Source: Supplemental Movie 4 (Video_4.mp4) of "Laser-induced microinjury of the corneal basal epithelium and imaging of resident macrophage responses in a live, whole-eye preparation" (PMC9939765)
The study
The authors inject a lipophilic membrane dye into enucleated mouse eyes, use high-power confocal laser scanning to damage a small patch of the corneal basal epithelium, and film resident immune cells in the central cornea.

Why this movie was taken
It accompanies Supplemental Movie 3, but covers a z-plane that includes a dendritic cell. Eyes are from Cx3cr1 +/GFP mice; the greyscale signal is GFP in Cx3cr1-expressing cells (mostly stromal macrophages in this region). The authors shaded the dendritic cell pink/red; it is defined by its long, slender processes. The dashed box is taken to mark the damaged region, as in the paper's figures; blue arrows are author annotations. Single panel, opening with a text card. Imaged at room temperature. The printed clock (apparently h:min:s) reads 02:09:46 at the end; its zero relative to the damage, and the frame interval, are not stated. Scale bar 30 µm.

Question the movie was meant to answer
Does the dendritic cell's shape or position change around the time of nearby epithelial damage, and how does its behaviour compare with that of the neighbouring cells?

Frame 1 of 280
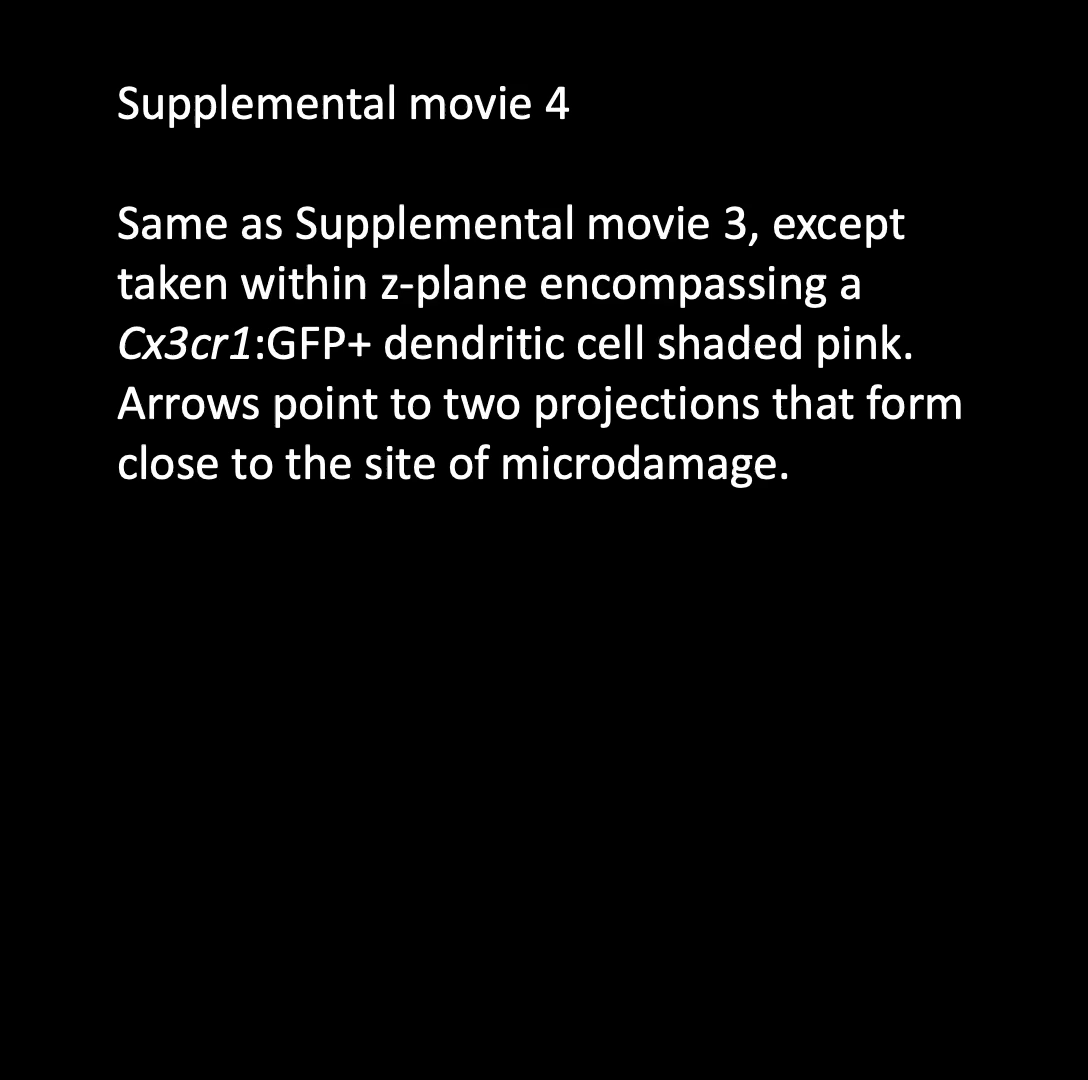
The system is the central mouse cornea, where a stratified epithelium rests on a basal layer and its basement membrane, above a collagen stroma populated by resident immune cells. Cx3cr1-driven GFP here marks mostly stromal macrophages, plus one dendritic cell that the authors recognise by its long, slender processes. In other work, resident corneal macrophages clear debris and support repair, while dendritic cells extend and retract processes to sample their surroundings and can carry antigen to lymph nodes. Injured epithelial cells are known to release danger signals such as ATP and IL-1, which could steer actin-driven protrusion in nearby leukocytes. Because the eye is enucleated, blood-borne recruitment and lymph node drainage are cut off, so any response should come from cells already in the tissue; room temperature probably slows it.

The experiment asks whether laser damage to a small basal patch makes the dendritic cell reshape or move, and whether neighbouring cells do likewise. No cell is visible yet: this opening card only states the authors' claim that two projections form close to the damage. The resting state is therefore still unknown, and baseline process motility will matter, since dendritic cells can also extend processes without injury.

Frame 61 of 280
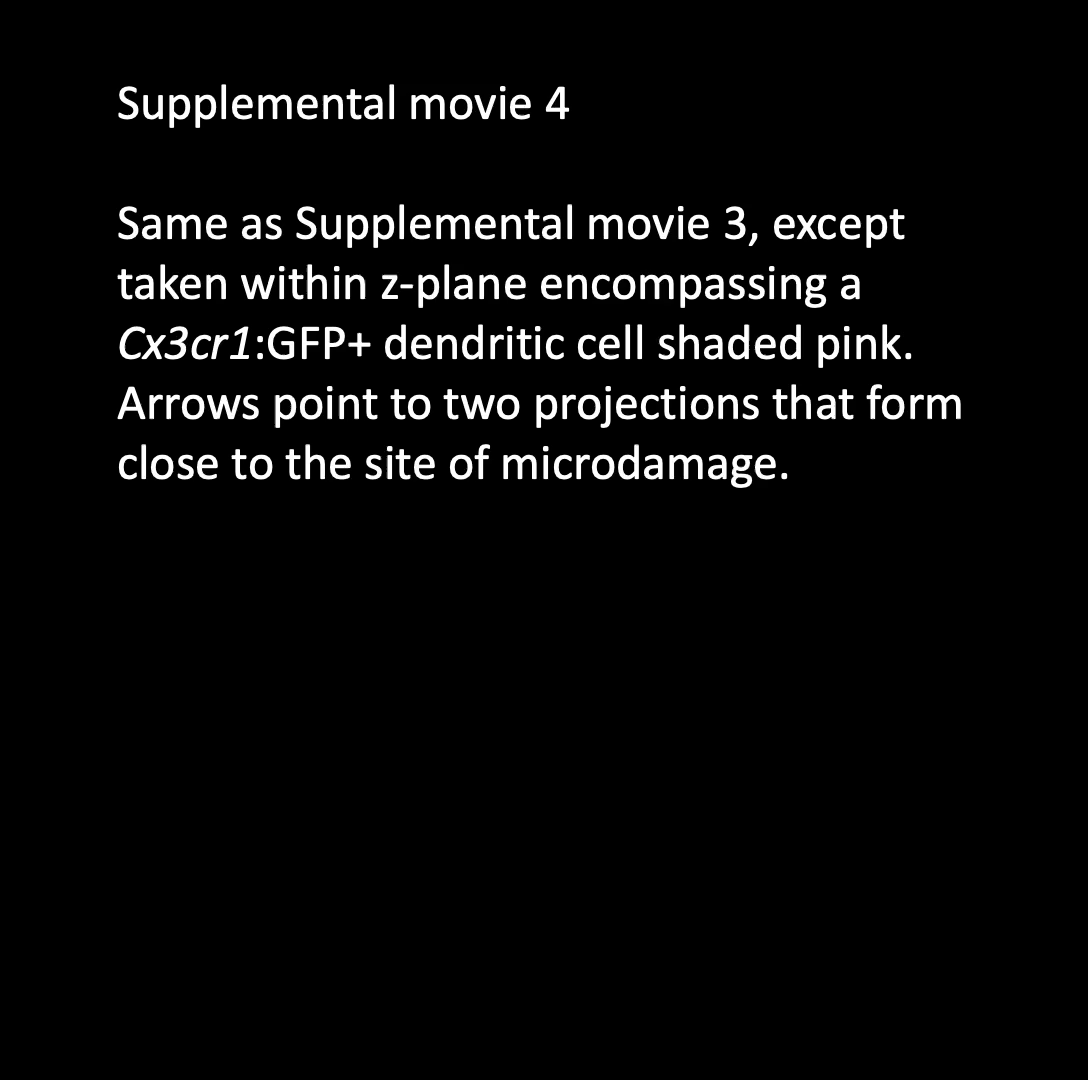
The dendritic cell and its macrophage neighbours have not yet come into view: the opening card is still up, so this stretch of the movie shows no tissue, and its frames cannot be counted as time before or after the damage. The cells' resting shape, their baseline process motility and their distance from the injured basal cells all remain unknown.

The authors' wording does set a test for the coming frames. If the two projections are a response to injury, the dendritic cell should extend them after the damage and toward it, and hold them longer than its other processes. Ordinary sampling would instead probably send processes out and back in all directions. Because this is a selected z-plane, a process tilting into focus could also pass for new growth.

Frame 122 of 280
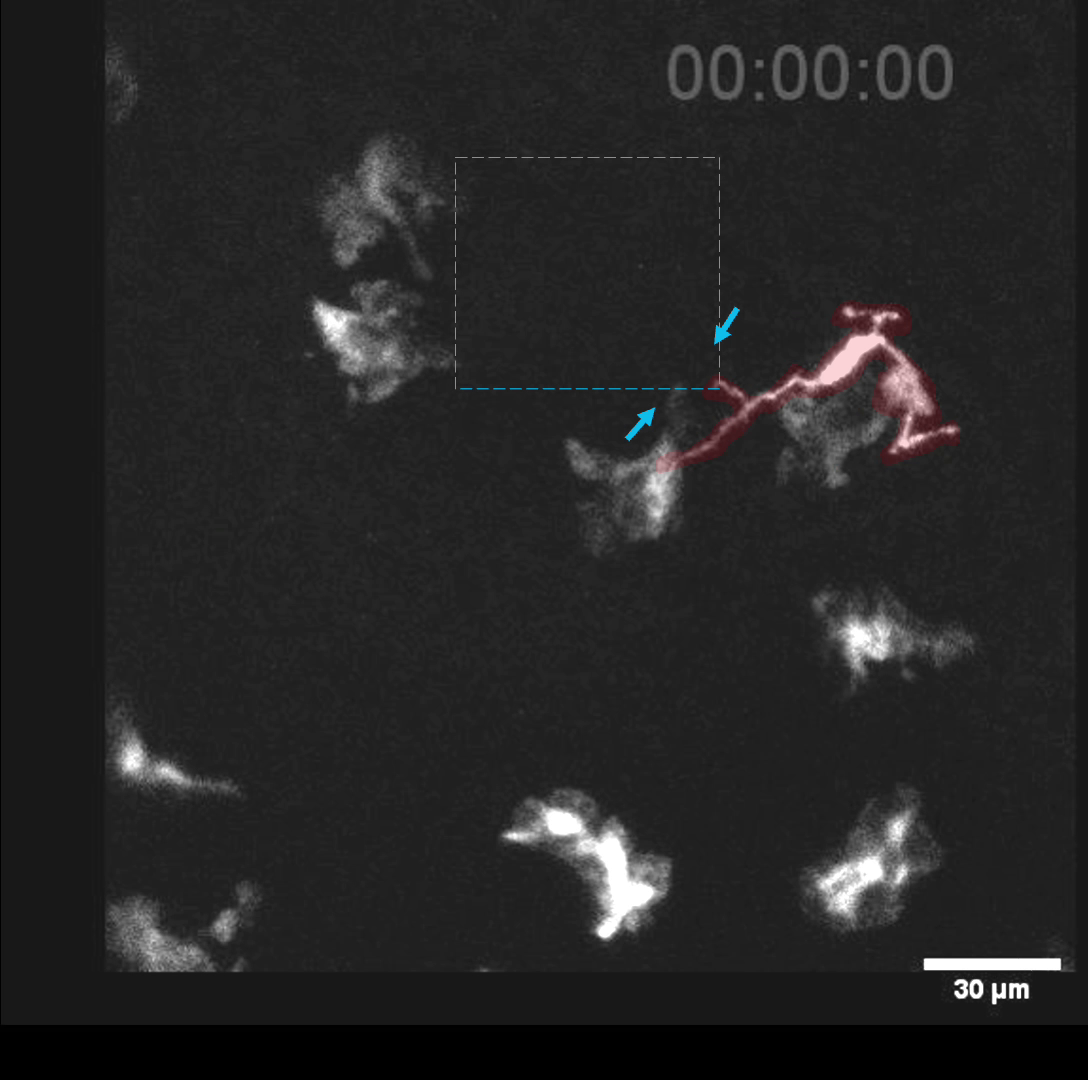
The dendritic cell starts the recording already polarised, with a body about 5 µm thick, a long thin process of roughly 35 µm running past the near corner of the damage zone, and a short side branch whose tip touches that corner. Other branches point away, as expected of a cell sampling several directions. Its reach toward the zone is therefore the starting state here, not yet a response. The companion movie of the same field calls the box the microdamage region and the series a response to it, so filming probably began after the laser, but the delay is not given.

The neighbouring GFP-positive cells, probably stromal macrophages, are broader, with ruffled, sheet-like extensions. None occupies the zone in this plane, though several border it. One overlaps the end of the long process and sends a faint extension toward the zone near one arrow, so new growth there must be assigned to the right cell. The sheet-like cell beside the dendritic body runs through a curved arm into the rounded bulb that the authors shaded as dendritic. That bulb could be the macrophage's own cell body, so the border between the two cells is uncertain; overlap alone does not prove contact.

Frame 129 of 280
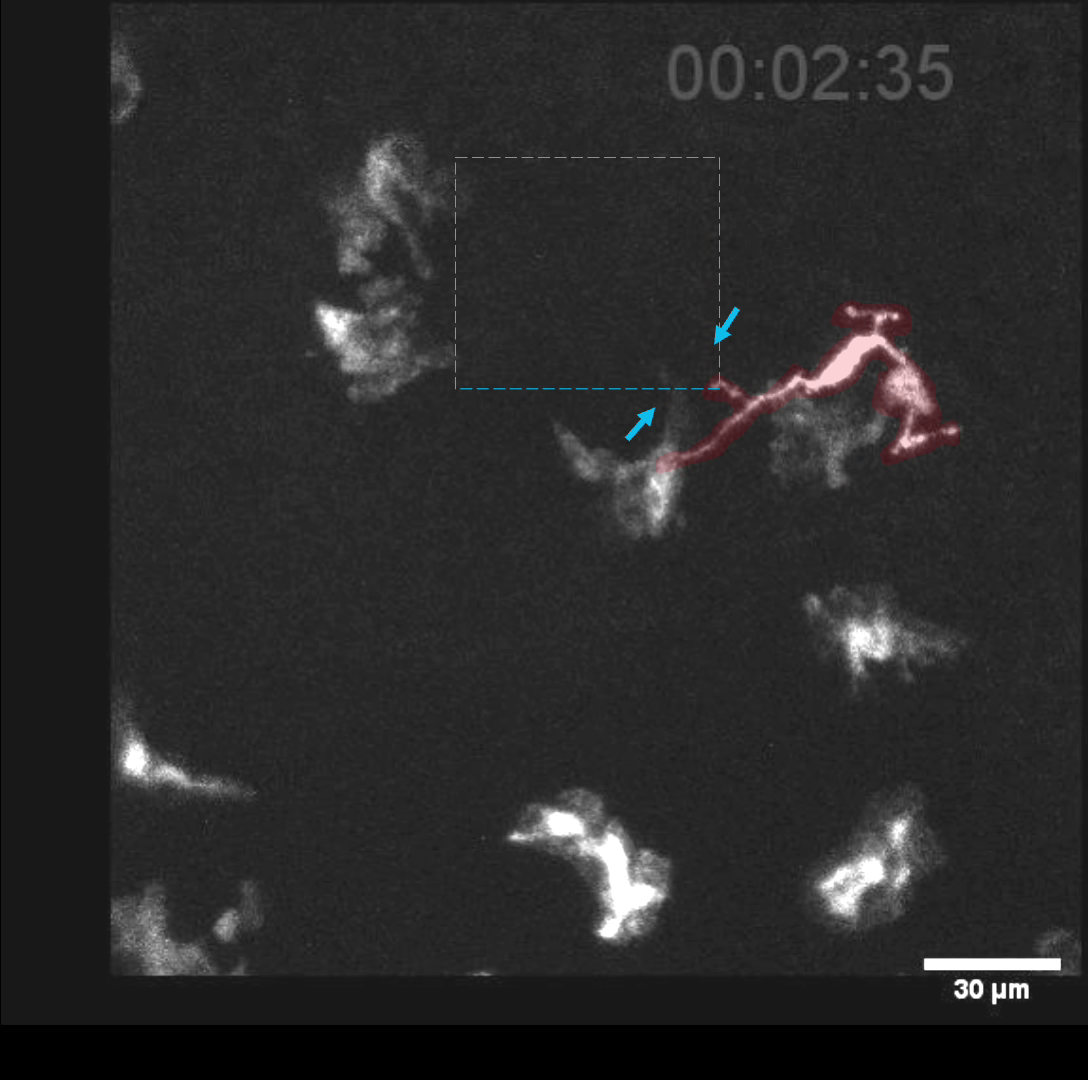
The dendritic cell holds its shape over the first 2.6 minutes: its body stays in place, and both the long process and the side branch reaching the zone's corner keep their length. Its scaffold is therefore stable on this timescale, with no sign yet of growth toward the injured patch.

The presumed macrophage overlapping its long process is livelier. It stretches its upper arm, on the side away from the dendritic cell, by about 4 µm, while its lower lobe on that side fades. This is probably actin-driven protrusion paired with retraction, though part of the lobe may have left the focal plane. Its faint upward extension now seems to just cross the zone's border, but is too dim to call a response.

Cells farther away also remodel: one at the field's edge lengthens its slender process by a few micrometres, while another draws in a tip. Such scattered changes suit baseline sampling better than a shared pull toward damage.

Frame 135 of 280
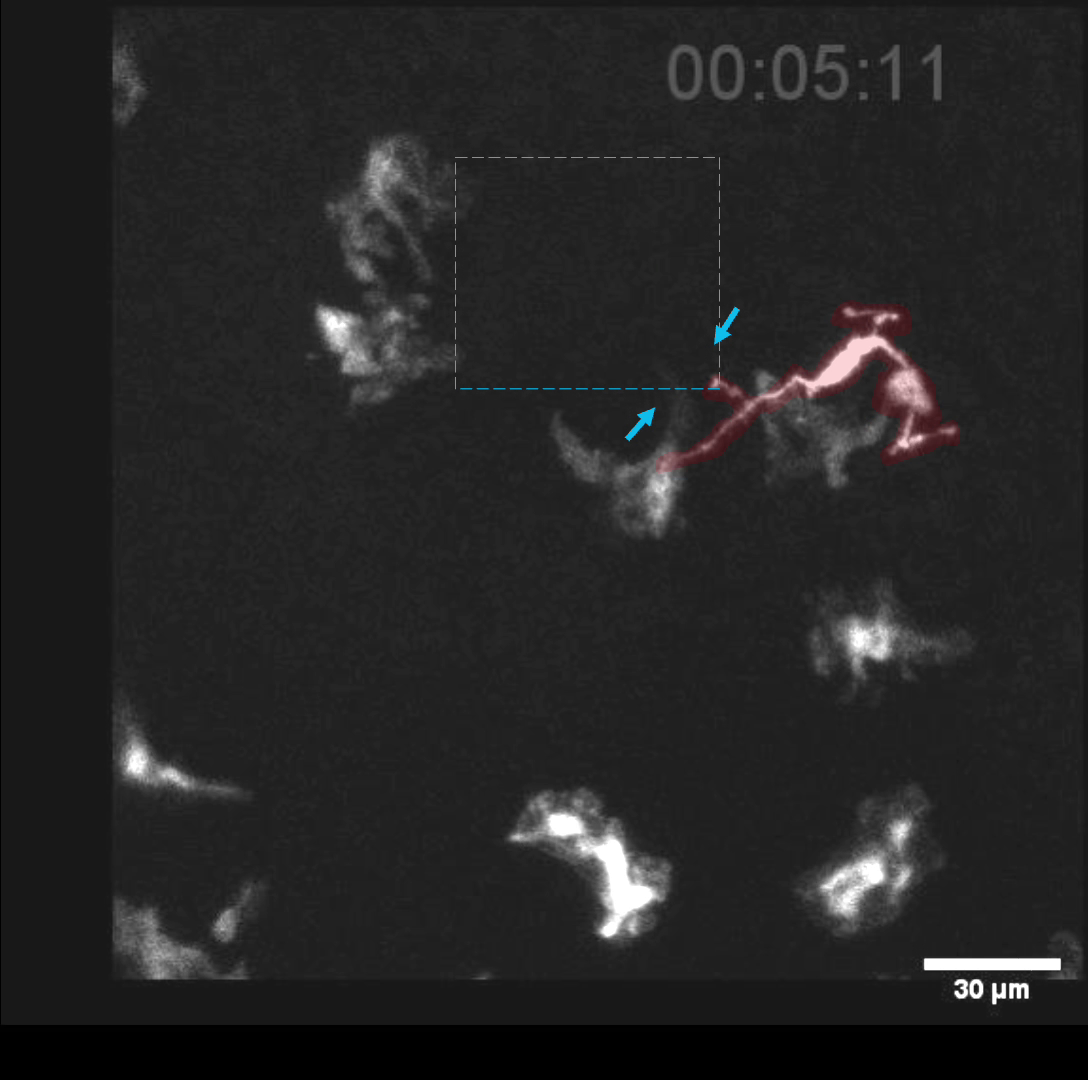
The dendritic cell still holds its scaffold at 5.2 minutes: its body, long process and side branch at the zone's corner keep their places, so there is no new reach toward the injured patch. The macrophages around it keep remodelling their edges while their bodies stay put. The sheet-like cell beside the dendritic cell pushes a blunt lobe about 5 µm up to the long process, near the side branch's base. This lobe belongs to the neighbour rather than to the dendritic cell, and their contact is unproven because the two may differ in depth.

A cell farther from the zone loses the small knob on one flank and raises a new projection on its zone-facing side, while also filling out elsewhere. The cell beyond it extends an edge roughly sideways to the zone. These mixed directions fit local cycles of actin protrusion and retraction, probably routine surveillance, better than a shared chemotactic pull. The faint extension near the arrow shows no clear advance.

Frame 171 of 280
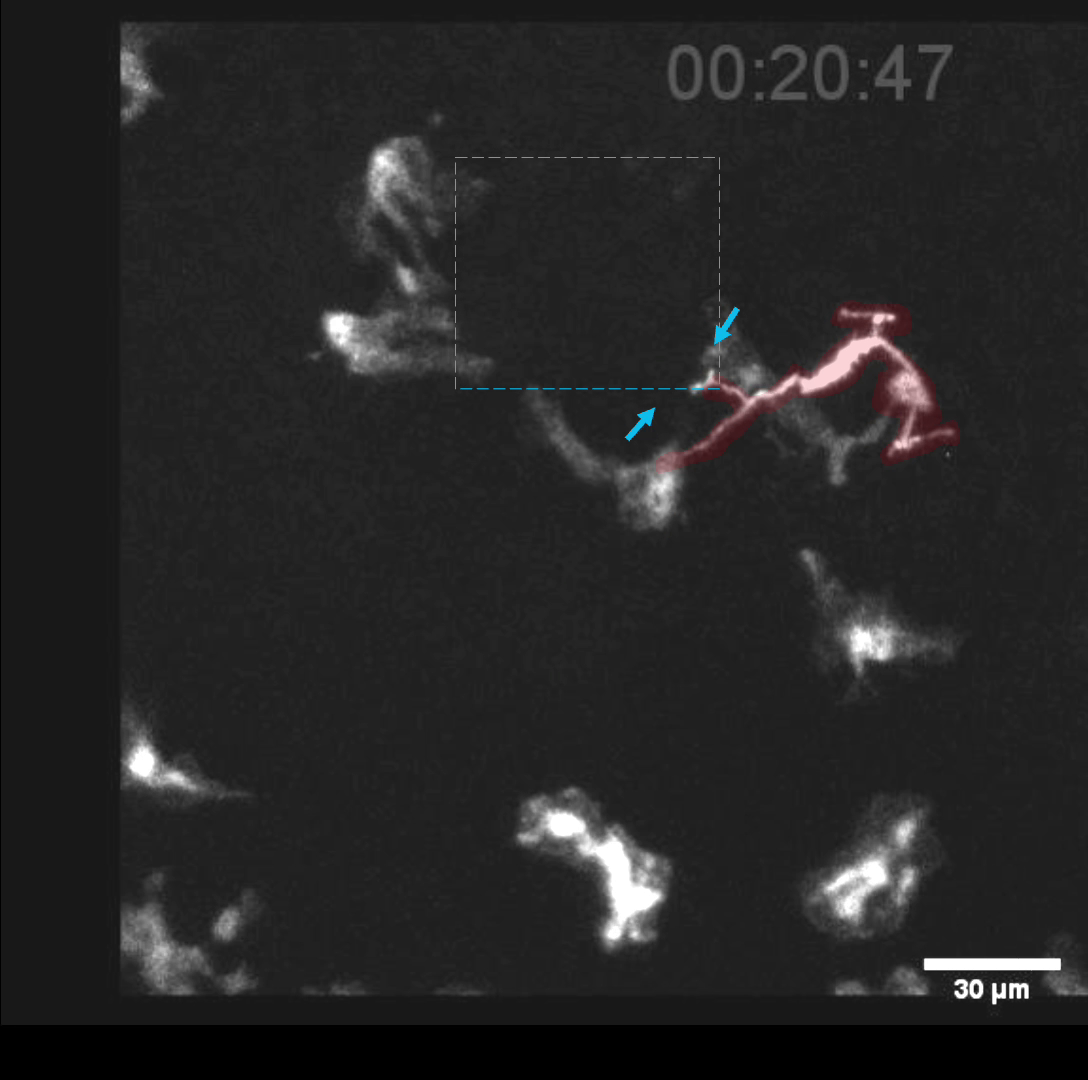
The dendritic cell now extends toward the damage zone, and only at its nearest branch. Around 13 minutes the tip at the zone's corner begins to lengthen along the zone's edge, gaining about 4 µm, and by 18 minutes it forks, sending up a second short prong. The outline of the body and long process stays anchored, so this is probably local actin-driven protrusion rather than migration. The second prong lies against a macrophage lobe, which blurs ownership.

The macrophages reach further. The sheet-like neighbour pushes its lobe roughly 15 µm past the long process to the zone's border and, by about 21 minutes, just across it, while its rear thins. Cells on the opposite flank send extensions inside, and another arm arrives at the near border.

This convergence of bordering cells from several sides weakens my earlier reading of routine surveillance and suggests a shared cue, perhaps ATP, which injured corneal epithelium is known to release (PMC3232242). A more distant cell also raises a slender zone-facing projection, but one such process could be ordinary sampling; the authors label that cell non-responding. The faint extension near the arrow has faded, so it was transient or left focus.

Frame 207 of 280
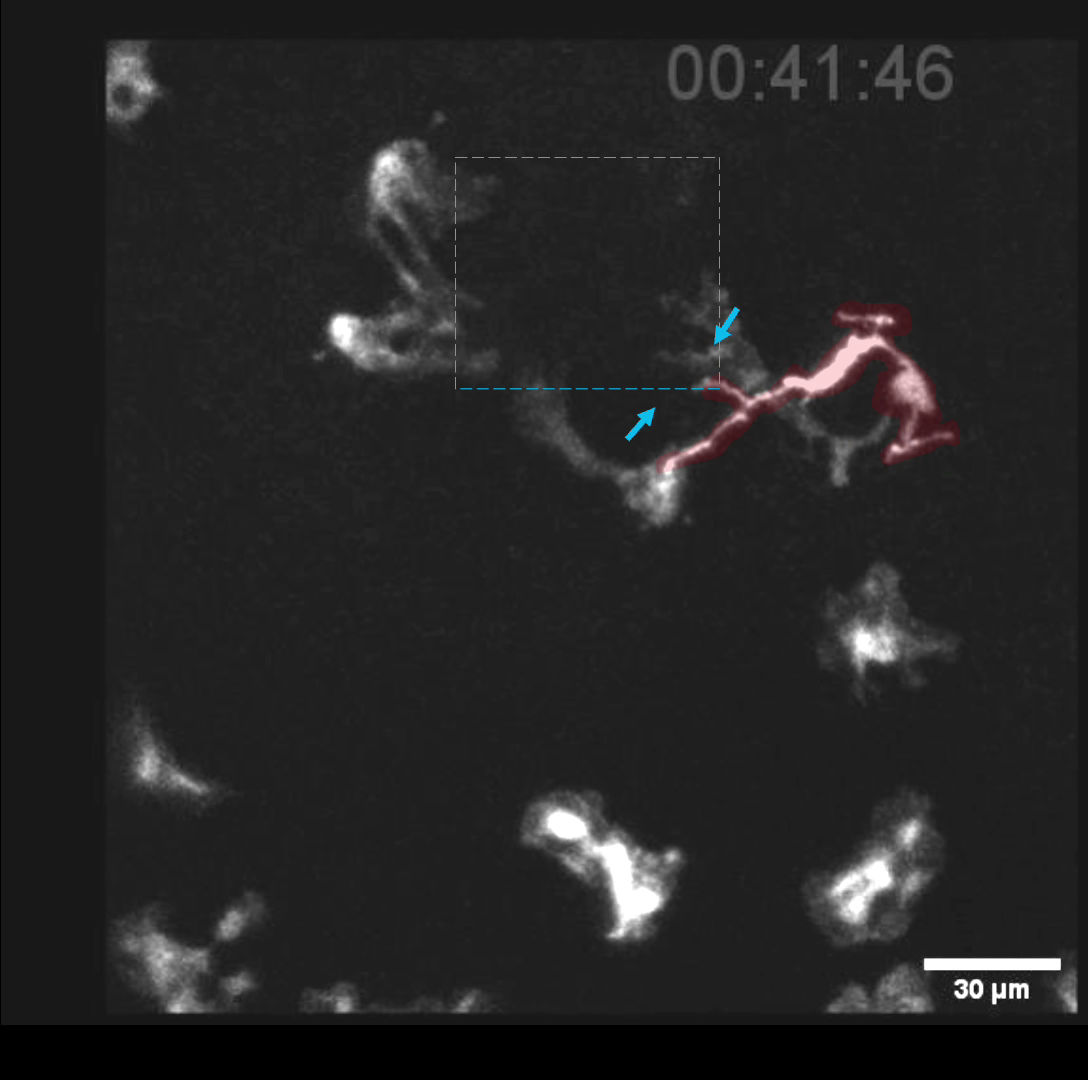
The response is now split: the presumed macrophages press into the damage zone while the dendritic cell does not advance. The sheet-like macrophage beside it is clearly past the border by about 23 minutes, with fingers some 7 µm inside, and reaches roughly 13 µm by 42 minutes while its rear thins to a curved strand still tied to a forked tail. That looks like front-led, actin-driven spreading, with the tail slow to release. The macrophage at the end of the long process broadens its arm into a fan at the near border, and the opposite-flank cells hold their extensions.

The dendritic cell keeps its body and long process in place. Its second prong can no longer be resolved after about 26 minutes, and its corner tip dims from about 34 minutes, through retraction, focus loss or masking by the macrophage's fingers.

The more distant macrophage withdraws its slender zone-facing projection by about 31 minutes and raises blunt lobes elsewhere, so that extension was transient. Sustained extension is confined to cells bordering the zone, as a short-range cue would probably produce.

